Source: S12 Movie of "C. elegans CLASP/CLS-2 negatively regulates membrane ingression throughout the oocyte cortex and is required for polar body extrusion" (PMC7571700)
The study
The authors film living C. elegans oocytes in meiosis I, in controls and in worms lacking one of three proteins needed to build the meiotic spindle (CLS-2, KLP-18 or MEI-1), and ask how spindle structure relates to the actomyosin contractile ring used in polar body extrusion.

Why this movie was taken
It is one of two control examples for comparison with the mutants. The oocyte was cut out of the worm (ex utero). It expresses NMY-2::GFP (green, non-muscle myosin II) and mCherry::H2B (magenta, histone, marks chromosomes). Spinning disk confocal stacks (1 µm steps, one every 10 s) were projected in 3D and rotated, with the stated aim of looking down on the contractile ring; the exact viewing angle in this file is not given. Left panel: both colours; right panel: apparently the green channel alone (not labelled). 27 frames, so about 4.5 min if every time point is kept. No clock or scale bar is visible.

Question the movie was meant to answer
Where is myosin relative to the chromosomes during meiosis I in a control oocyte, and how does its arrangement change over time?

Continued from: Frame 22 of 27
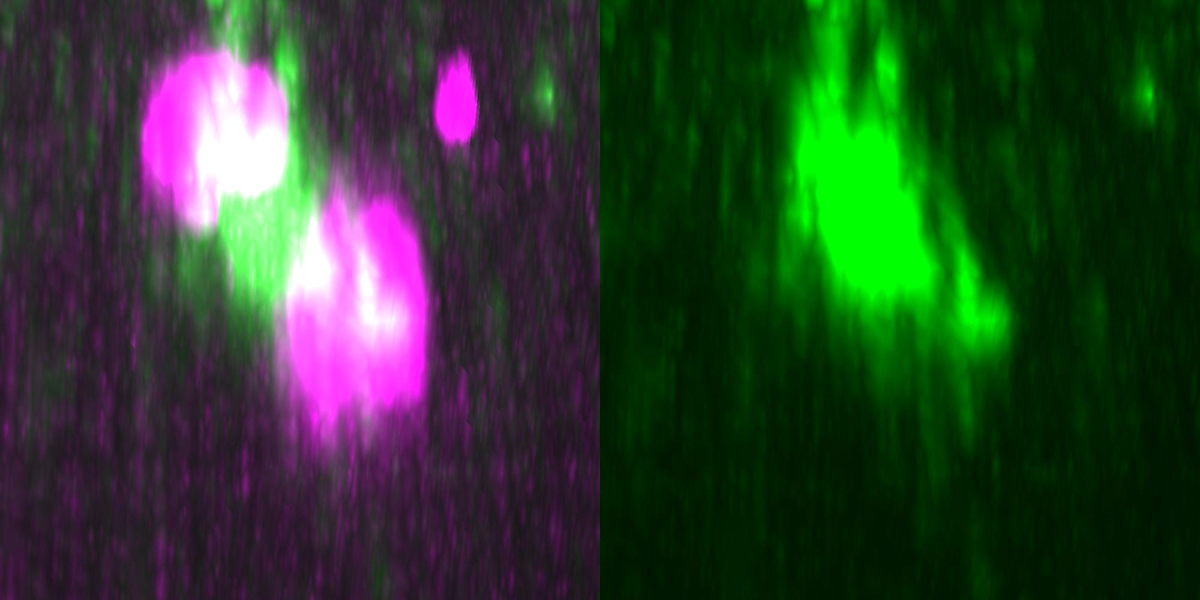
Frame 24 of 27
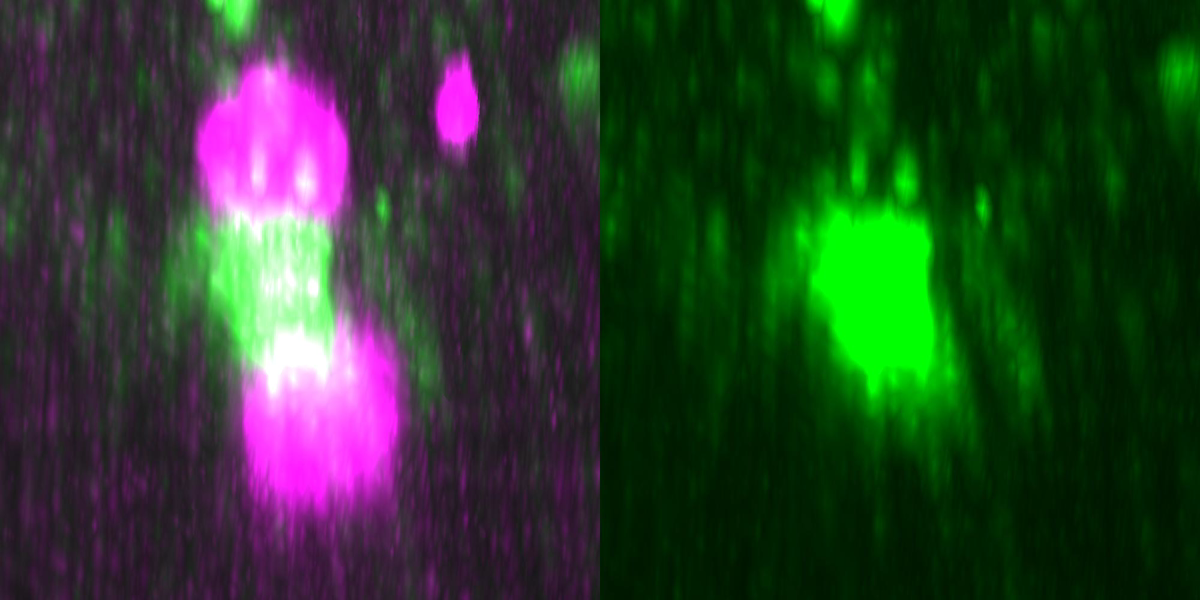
The NMY-2 mass settles between the two homolog sets as a short, stout column, which strengthens the ring-to-tube reading. Myosin withdraws from over the cableward set until its end meets that set's inner edge, while still overlapping the other set. The earlier overlap was therefore probably one of depth. A solid plug or a side-on ring would look similar, and saturation hides any lumen.

The sets move apart by about 15% in the first 10 s, then nearly hold their spacing while both shift away from the cable side. The small H2B-positive body stays put, so the division apparatus probably moves as a unit. Their axis keeps turning, so tilt could account for some of the separation.

The cables break into spots and lose their visible link to the column, and the strip over the second set is lost. Flanking streaks appear briefly, then become diffuse. Cortical myosin is probably being gathered in or disassembled as closure ends. Which set will be discarded, and whether scission has occurred, remains unclear.

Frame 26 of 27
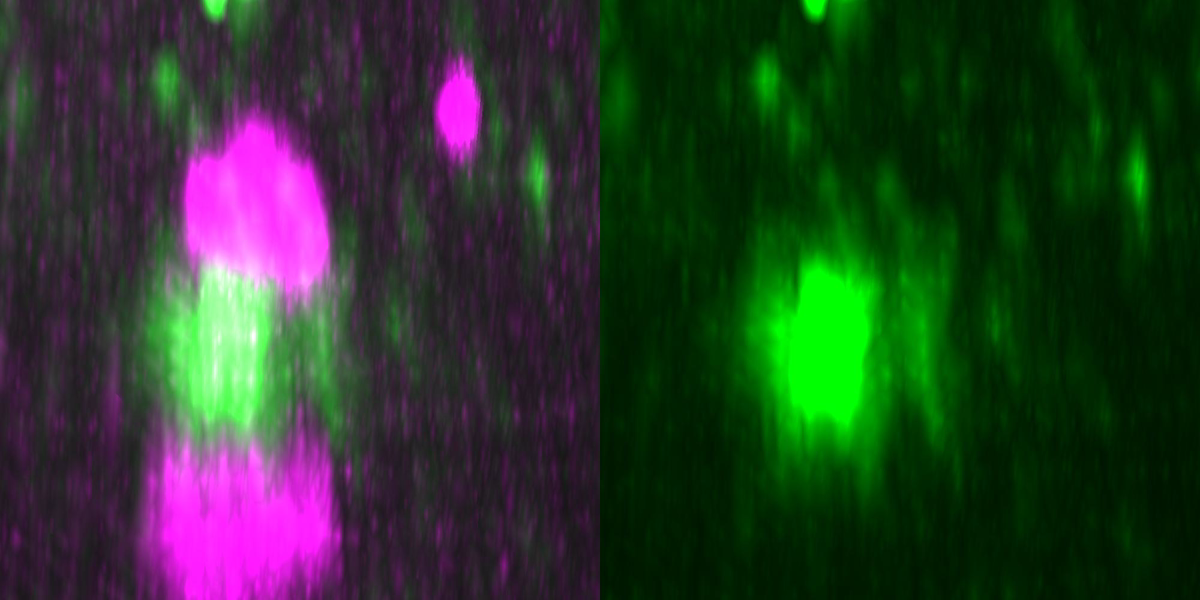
The homologs keep separating while the NMY-2 column between them thins, as expected for a late ring-to-tube structure. Its densest part loses between a quarter and a third of its width, mostly in the last 10 s. Its length drops earlier, by about a sixth in the first 10 s as its slanted end is drawn in, and then hardly changes. Constriction and myosin loss could both contribute: a dimmer haze remains around the core, and saturation still hides any lumen.

Myosin's strong overlap with the second set disappears in the last 10 s as that set pulls clear, supporting my depth explanation. Both sets travel away from the cables, but the second goes farther, widening the gap mostly in the last 10 s while the small H2B-positive body stays put. The axis also turns, so tilt may account for some of this. The second set broadens and blurs, perhaps because it moves deeper, whereas the other stays compact. That alone can't identify the polar body.

A fainter NMY-2 band on the side facing the small body strengthens alongside the column, so flanking myosin did not simply disperse. It may be a furrow wall or cortical fold. Scission remains unresolved.

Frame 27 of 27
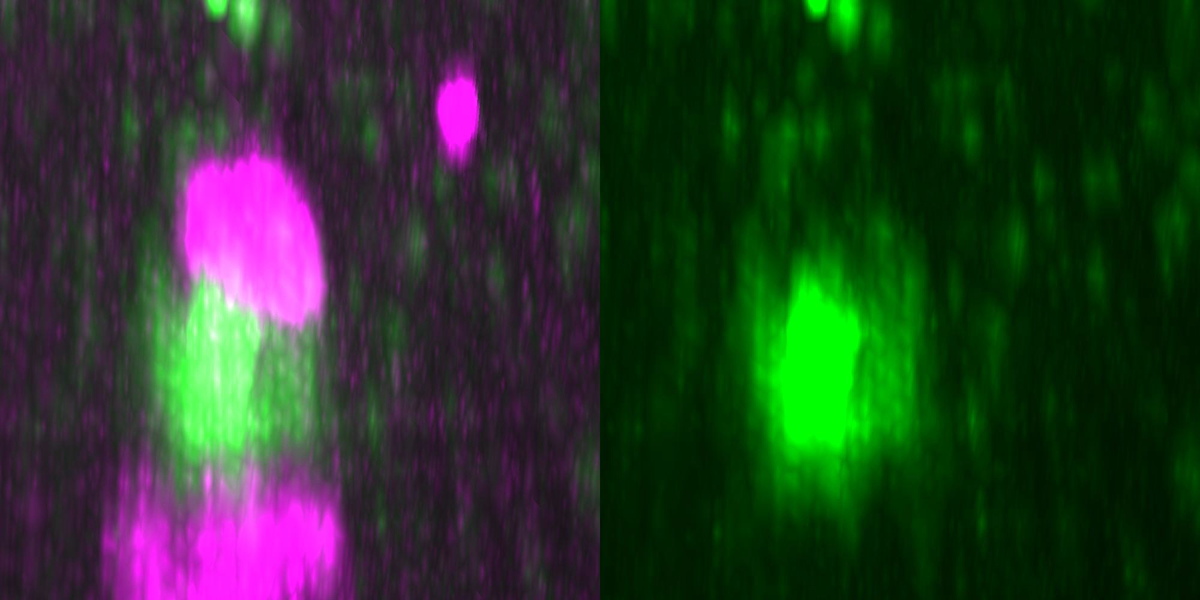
The division apparatus ends the movie as two homolog sets joined by a persistent NMY-2 column, and the column's rapid thinning has paused. Its dense core keeps nearly the same width and lengthens only slightly, so a late ring-to-tube structure holding its calibre fits best, although saturation still hides any lumen. The column and both sets shift together away from the cables while the small H2B-positive body stays put. This is mostly joint movement; any further separation is slight and hard to measure because the second set now runs out of the field.

That set's near edge becomes dimmer and more ragged, probably from movement in depth rather than chromosome loss. The flanking myosin band loses definition and becomes a haze closer to the column, as if a furrow wall were drawing in, though a turning fold would look similar.

Overall, myosin goes from surrounding the chromosomes to lying between the two sets. Scission, and which set becomes the polar body, remain unresolved.

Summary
An oocyte discards half its homologs by combining spindle-guided RhoA signalling with an actomyosin ring that constricts between the separating sets (known from other work). Times assume every 10 s stack was kept. At 0 s, NMY-2 lies in separate clusters around myosin-poor cortex holding one H2B mass. Clusters move inward and brighten, probably by flow plus recruitment, forming a nearly complete ring by 50–60 s and a thick collar by 70 s. The opening shrinks throughout this time, roughly halving in each 10 s step from 50 to 70 s, and by 100 s is a slit of about two-fifths its 70 s area, while cortical cables join the collar. Dense myosin then declines from about 120 to 180 s as the ring tilts, ingresses or disassembles. The chromosome mass notches by 180 s and resolves into two sets by 200–210 s, as myosin condenses between them. By 230 s NMY-2 forms a short column, which narrows by 250 s and then holds its width to 260 s. This fits ring-to-tube conversion, but no lumen, membrane or scission is visible.

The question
The movie answers this partly. Myosin's overall rearrangement is clear: it starts as patches around the chromosomes (frame 1), becomes a ring encircling them in projection (frames 6–8), and constricts into an uneven, slit-like collar (frame 11). Dense myosin then thins (frames 15–19), before NMY-2 collects between two chromosome sets (frames 21–22) and persists there as a column (frames 24–27). The study's other NMY-2 control shows the same broad order: ring, slit, then dense myosin between two sets. Depth remains unclear: projection cannot show whether chromosomes lie within, above or below the ring, and the axis turns. In other control oocytes the ring forms early in anaphase B (PMC10569601), so the single early mass may be two overlapping sets. Here, anaphase onset, the polar body's identity, tube lumen and scission are unresolved. Controls alone cannot show how spindle structure matters without the mutants.

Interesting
Myosin disperses, then condenses. Dense NMY-2 declines before reappearing between the chromosome sets (frames 15–22), yet the signal across the whole field keeps falling. Redistribution into a compact mass could therefore be enough; recruitment to a tube is possible but hidden by saturation, and tilt could mimic both. In the other control, a dense mass persists without so marked a dispersal, so this phase may not be general. Confidence is low to moderate; unsaturated 3D measurement of total NMY-2, with photobleaching recovery, would test this.

Cables join the collar, then shorten into it or fragment (frames 11–24). Similar cables attach to the ring in the other control. They may transmit tension and gather cortex, or simply mark folds; the study's membrane-labelled control does fold beside the spindle and elsewhere. I am moderately sure of the attachment, not of its mechanics. Laser cutting would test tension; a membrane marker alongside NMY-2 would reveal folds.

The ring closes asymmetrically. One flank stays thick while the other thins (frames 11–15). Spindle tilt or uneven RhoA activity might bias it, but viewing angle could exaggerate the difference. Confidence is low; imaging spindle, membrane and active RhoA in 3D across many oocytes would show whether the bias recurs and follows spindle tilt.

